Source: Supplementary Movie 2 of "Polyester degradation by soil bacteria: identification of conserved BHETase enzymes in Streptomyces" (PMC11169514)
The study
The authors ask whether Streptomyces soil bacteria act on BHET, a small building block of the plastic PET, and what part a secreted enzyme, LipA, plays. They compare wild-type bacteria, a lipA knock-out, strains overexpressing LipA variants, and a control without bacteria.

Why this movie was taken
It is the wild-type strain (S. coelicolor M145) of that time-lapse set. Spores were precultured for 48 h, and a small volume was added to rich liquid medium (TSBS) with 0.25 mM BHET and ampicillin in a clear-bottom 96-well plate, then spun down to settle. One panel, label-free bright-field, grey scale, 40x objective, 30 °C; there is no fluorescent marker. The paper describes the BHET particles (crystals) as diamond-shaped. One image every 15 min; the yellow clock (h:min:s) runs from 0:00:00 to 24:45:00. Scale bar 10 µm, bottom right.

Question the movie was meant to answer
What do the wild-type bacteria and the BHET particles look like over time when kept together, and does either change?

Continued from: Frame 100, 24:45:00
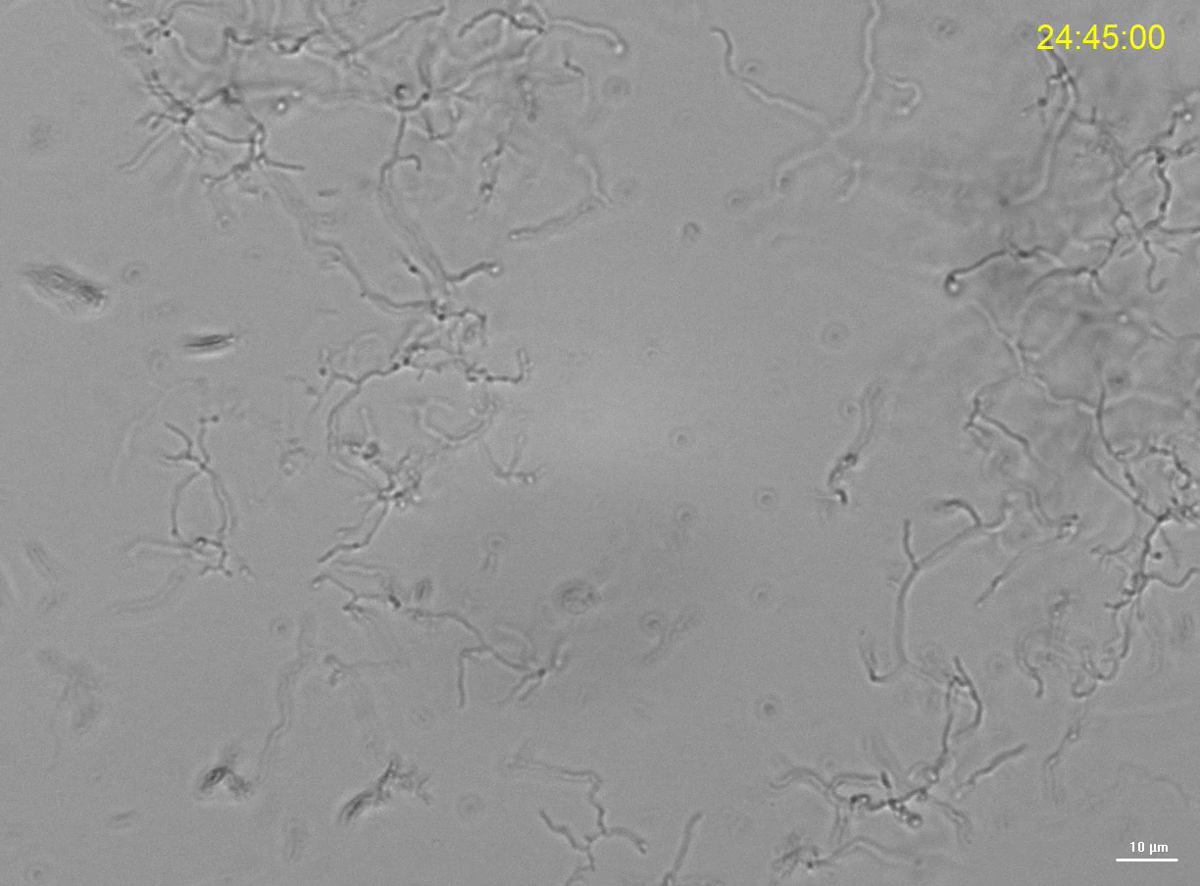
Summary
*Streptomyces coelicolor* grows by extending and branching its hyphal tips, while BHET lies beside it as crystals that can be depleted by dissolution or esterase activity. From sparse filaments at 0:00, hyphae elongated clearly by 4:30 and formed branched mycelia by 7:45. Advancing tips commonly gained about 5–8 µm per hour, although many others stalled. From about 20:15 to 24:45 the upper-left and right-hand mycelia spread into networks rising above the floor. Some of the final richness reflects the focus shift by 24:00.

BHET loss was gradual and began early. Plates had straight edges near 1:00, a first notch by 4:30 and scalloped edges by 7:45. Isolated plates that never moved lost about 12% of their area by 7:45, a fifth by 11:00, a third by 16:30 and half by 19:00, then vanished between about 20:15 and 22:30. Hyphae and crystals also shifted abruptly, as when a crystal pair jumped between 18:45 and 19:00, but movement does not explain the shrinkage. Thick crystals remained at 24:45, yet one shortened from about 13.5 to 9 µm.

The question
The movie answers the descriptive question clearly. Both change. The bacteria go from scattered hyphae (0:00) to branched, partly connected mycelia (24:45). BHET goes from smooth plates (1:00) to scalloped (7:45), ragged (16:30) and lost (about 22:30). The 24:45 frame alone cannot measure loss, because focus has left the floor.

The study's other movies narrow the cause. Without bacteria, the plates keep smooth edges and nearly constant area for 68 h, so unaided dissolution in that well does not explain the loss. With the lipA knock-out, plates look largely intact at 16:30 but are mostly gone by 25:00. The bacteria therefore matter, and LipA is not strictly required, though the later start of visible loss would fit a contribution. Each is one field, with different amounts of mycelium, so the delay is only suggestive. None of the movies shows that BHET feeds growth; that needs product measurements.

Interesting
1. BHET plates become toothed and granular instead of shrinking smoothly, often without touching hyphae, and a touched plate fares little differently. Attack may start at crystal defects, through enzyme diffusing in the liquid that drains dissolved BHET. I am confident of the roughening and of its dependence on bacteria, but not of the mechanism. Filtered culture supernatants, with active or heat-inactivated enzyme, could be tested on isolated crystals while dissolved BHET and MHET are measured.

2. Some hyphae stall for many hours while neighbours grow: the long lower-right filament and a short upper-centre one barely lengthen between 7:45 and 20:15. They could be dormant, damaged or dead. The stalling is fairly certain, its reason unknown. Viability dyes, fluorescent D-amino acids marking new wall, and DivIVA-GFP would distinguish these.

3. Mycelia fold, swing and move crystals within one or two 15-min intervals (3:00–3:30, 18:45–19:00). Growth against anchor points may store tension, then release it. My confidence is moderate, since jolts or liquid flow could contribute. Faster imaging in flow-free chambers, with tracer beads and laser cutting of hyphae, would test this.

